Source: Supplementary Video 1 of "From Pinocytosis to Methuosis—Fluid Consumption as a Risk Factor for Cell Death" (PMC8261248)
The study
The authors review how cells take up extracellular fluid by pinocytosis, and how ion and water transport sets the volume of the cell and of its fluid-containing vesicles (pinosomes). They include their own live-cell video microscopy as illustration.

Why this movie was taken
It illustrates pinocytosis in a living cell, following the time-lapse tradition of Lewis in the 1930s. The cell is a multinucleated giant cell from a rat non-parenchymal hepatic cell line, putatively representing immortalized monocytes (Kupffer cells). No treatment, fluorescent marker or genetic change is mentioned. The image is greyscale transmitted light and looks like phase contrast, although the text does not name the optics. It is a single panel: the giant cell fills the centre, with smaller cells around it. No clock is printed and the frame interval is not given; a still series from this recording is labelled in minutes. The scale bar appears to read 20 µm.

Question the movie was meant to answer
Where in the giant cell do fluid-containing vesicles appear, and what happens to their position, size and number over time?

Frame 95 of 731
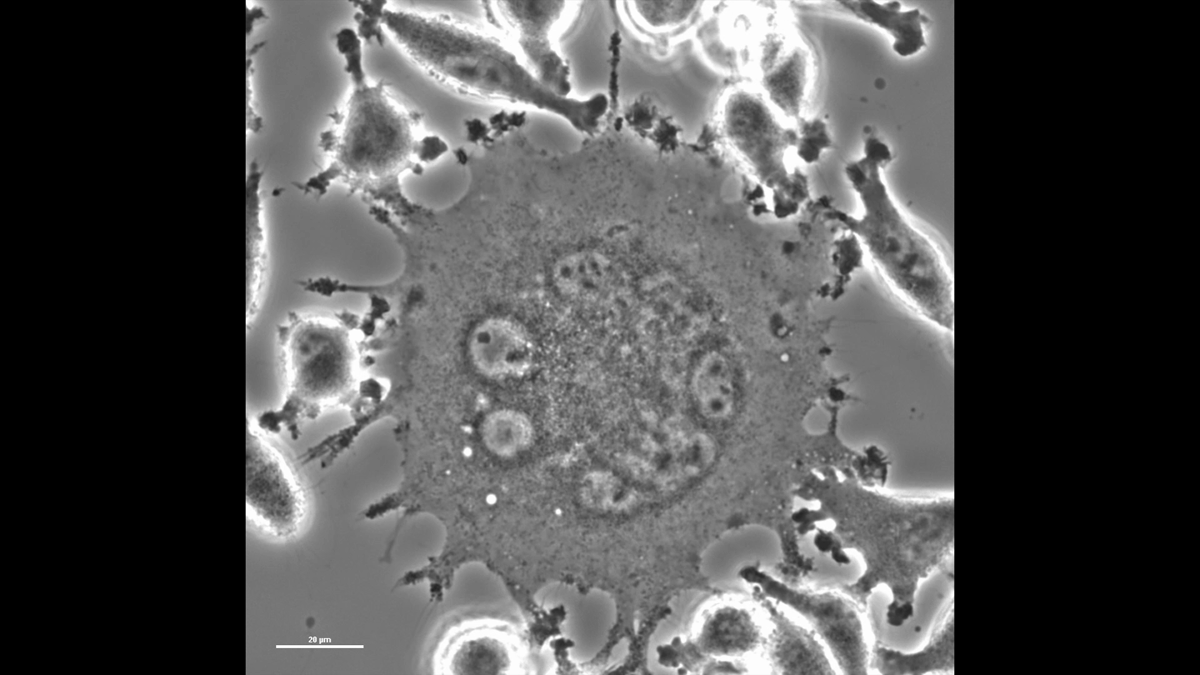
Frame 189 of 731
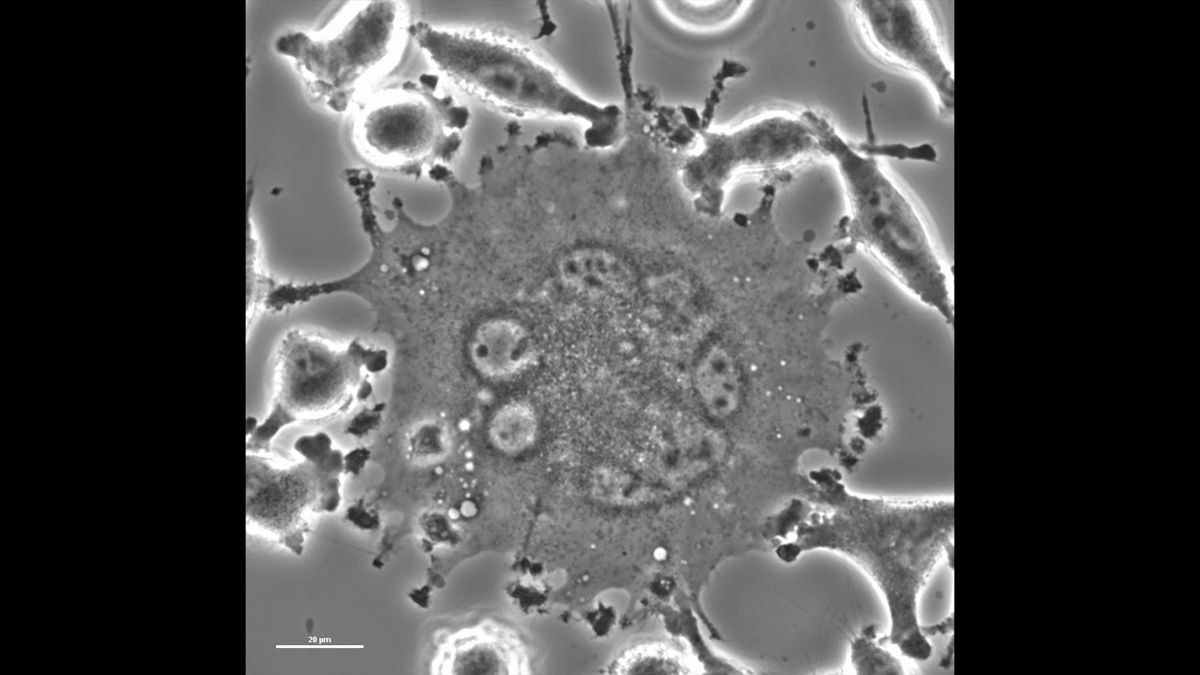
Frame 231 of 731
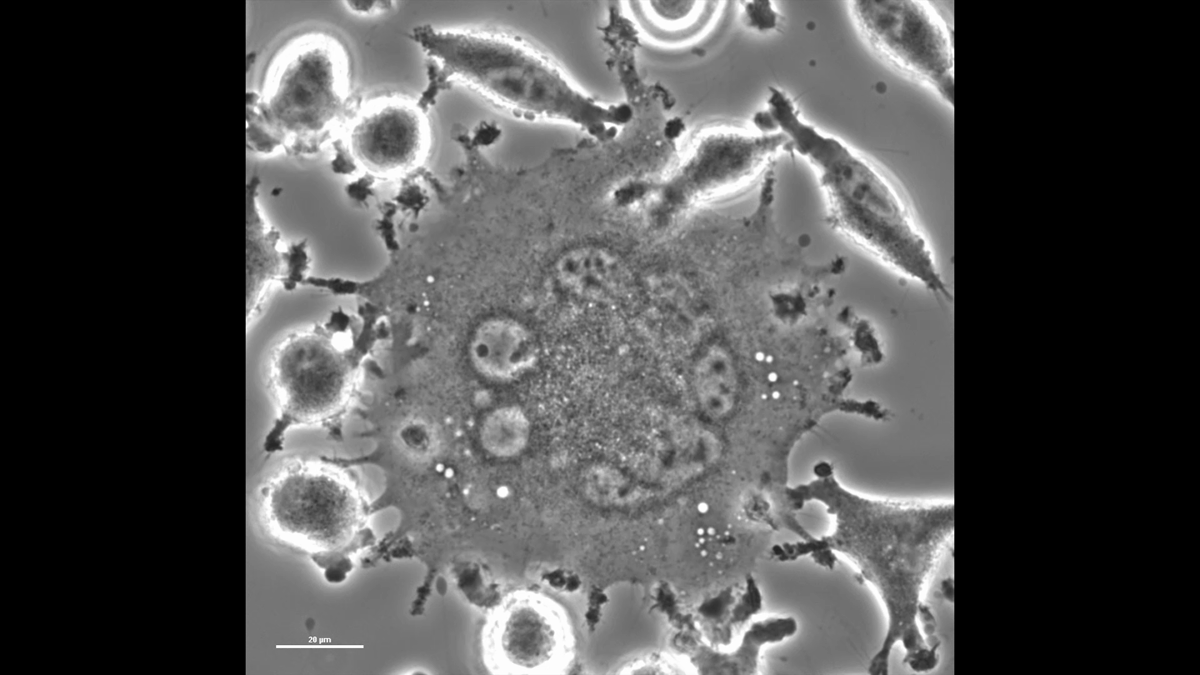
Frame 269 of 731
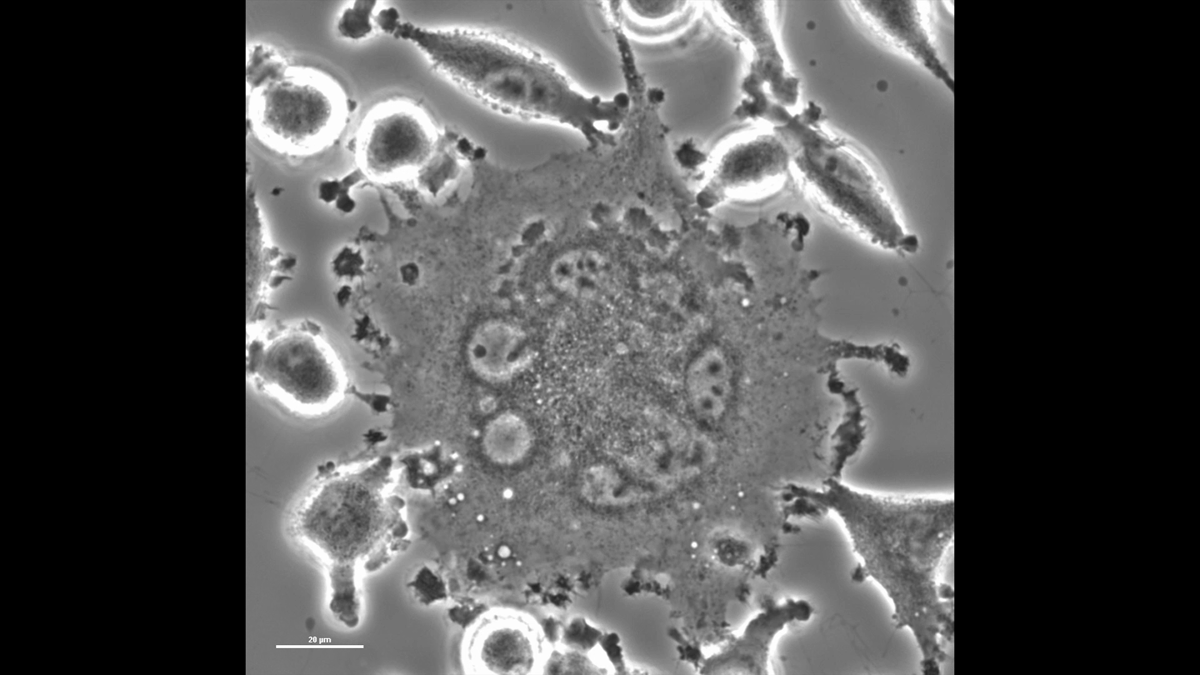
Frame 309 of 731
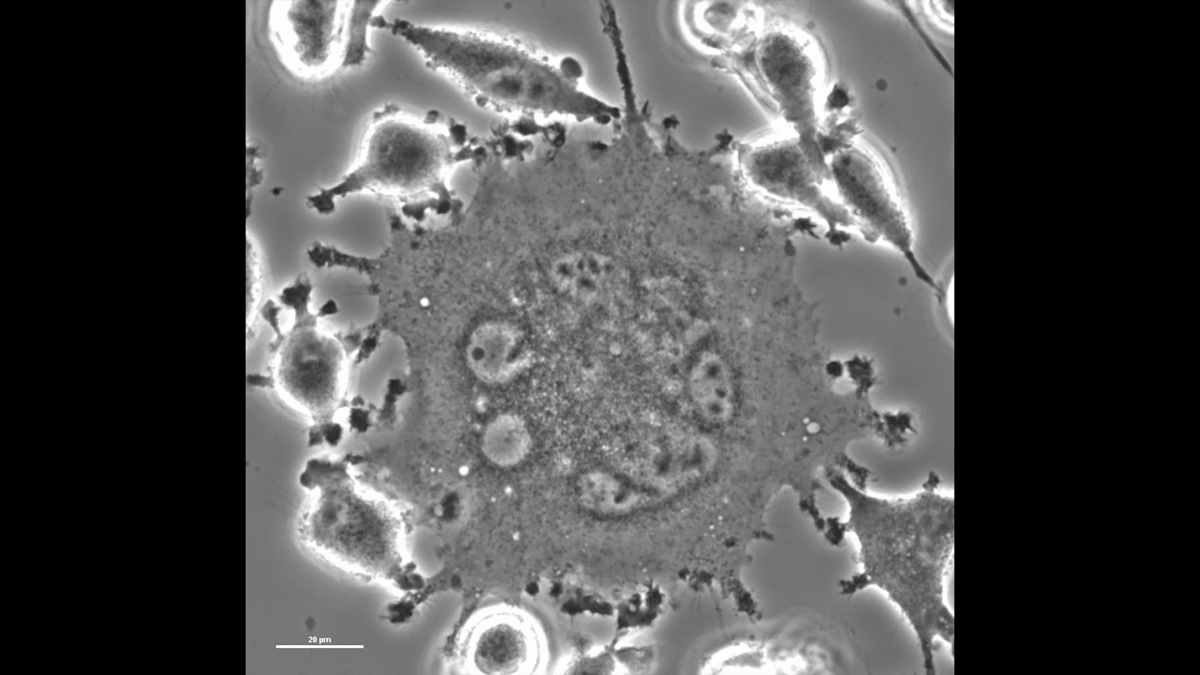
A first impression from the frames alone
Ruffling fronts start along the nuclear contour, travel outward and leave almost no vesicles. Seen: folds arise beside nuclei at about 55, 141, 253, 395, 569 and 707. At 396-399 a dark crescent follows the upper-left nucleus, and at 708-711 a scalloped collar hugs the lower-left nucleus before spreading and fragmenting. Several fronts reach the margin, where the lamella thickens or advances, yet few clear vesicles follow, whereas small closed rings in the same cell often yield vesicles. Established: recurrent dorsal actin waves exist in fibroblasts. Inference: one ruffling machinery may have two outcomes, with small closed rings sealing fluid and long open fronts feeding the edge. The start line may be set by the change in cell thickness, or by perinuclear microtubules or membrane.

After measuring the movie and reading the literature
Some membrane folds travel outward from the nuclei
In one giant cell, four of six listed folds first show along the rim of the nuclear ring and move outward, but only one is clearly followed to the cell edge with few fluid vesicles left behind, and other folds start elsewhere or run inward.

Two tests the claim needs were not run: a null for where folds start, and a blind vesicle count per open front and per ring. Preference for the nuclear contour and low yield as a class therefore remain untested. The second recording is the same cell, so everything here is one cell.

The giant cell has a ring of nuclei surrounded by a thin sheet. Of six listed episodes, four show a fold along the nuclear contour that moves outward. In the clearest (253-295) dark lines appear against the upper nuclei, join into a scalloped fold and reach the margin about nine minutes later, at about 2 µm/min in the sectors with a clean order (taking one unique frame as a minute); two other sectors show no clean order. A crescent appears beside the left nuclei between 393 and 395, and a collar round the lower-left nucleus between 705 and 707. Neither is followed to the margin: the crescent breaks up and the collar stays about 5 µm out. Focus and drift do not explain the folds.

Several results go against the general claim. The fold at 55 starts in the sheet; that at 569 is mainly mid-sheet and later runs inward. Before 141 a front arrives from the edge, meets the nuclei at 111 and slides along them. A neighbour withdrew before 253, and a ring closed beside the nuclei before 395. Only 707 lacks such a forerunner. Across the movie the outward bias is weak.

Few vesicles follow 253, and 55, which did not start at the contour. After 141 the count rises from 2 to 8-11, with rings contributing; after 395 droplets appear without a net rise; 707 is cut short. Rings raise the same imperfect count from 3-4 to 7-9. Uptake into invisible vesicles stays open.

Most likely these are dorsal actin waves confined between nucleus and edge; no actin signal was seen. Fibroblast ruffles already avoid the nucleus, reverse or stall at both boundaries, break into arcs and orbit the nucleus. Microglial waves have similar speed but run toward the nucleus. The review's passages read and Figure 1 do not report outward fronts. What is left as new is the line-like first appearance along nuclei, three times in one cell; its cause cannot be tested here.

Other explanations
1. Specific perinuclear trigger (thickness step, microtubules, membrane supply). For: collar and crescent follow the nuclei and appear within one sampled interval. Against: folds also start in the sheet and at the margin. Not testable here. About 0.12.
2. Reflection or continuation of an arriving front. For: 99-121 before 141. Against: none seen before 253, 395, 707. About 0.6 for episode 141 only.
3. Local trigger by a neighbour or by a ring beside it. For: neighbour process before 253, ring at 385-391 before 395. Against: not evident before 707, apart from round cells nearby. About 0.2.
4. Nuclear movement, focus or registration artefact. Against: raw frames show textured folds moving with nuclei in place, focus stable. Below 0.03.
5. Fronts seal fluid in vesicles below visibility. For: small droplets after 395. Needs dextran. About 0.4 for some uptake.

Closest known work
Nearest: PMC4289068 (opened), fibroblast circular dorsal ruffles in phase contrast. Same: waves bounded by nucleus and edge, reversal, stalling, arcs, orbiting. Differs: they start from points; 0.13-0.21 µm/s against about 0.03-0.06 µm/s here. Left as new: line-like first appearance along nuclei, in a multinucleated macrophage-like cell.
PMC6705860 (opened): microglia dorsal waves, 2.5 µm/min, about 47 µm long. Same: speed and length scale. Differs: they start behind the leading edge and run toward the nucleus.
PMC5902610 (opened): dorsal ruffle waves; vesicles 'invariably' follow closure. No nuclear-contour start in the passages read.
PMC8355319 (opened): several ruffle shapes seal, mostly by collision; without PI3K activity they fail to.
PMC5481797 (abstract only): ruffles as bistable fronts. PMC4675895 (abstract only): giant cells have extensive ruffles.

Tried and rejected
3D component tracking merged most ruffling into a few giant objects. One vesicle count gave no output and one missed large Figure 1 vesicles masked as halo; a check replaced them. Sector-wide percentiles mix in margin ruffles; used only to show that 707 stays near the nucleus and that 253's trailing side is slow. The sector-165 lag, first read as support for 395, is withdrawn because it precedes the crescent. The earlier wording that folds in general reach the edge was dropped: only 253 clearly does.

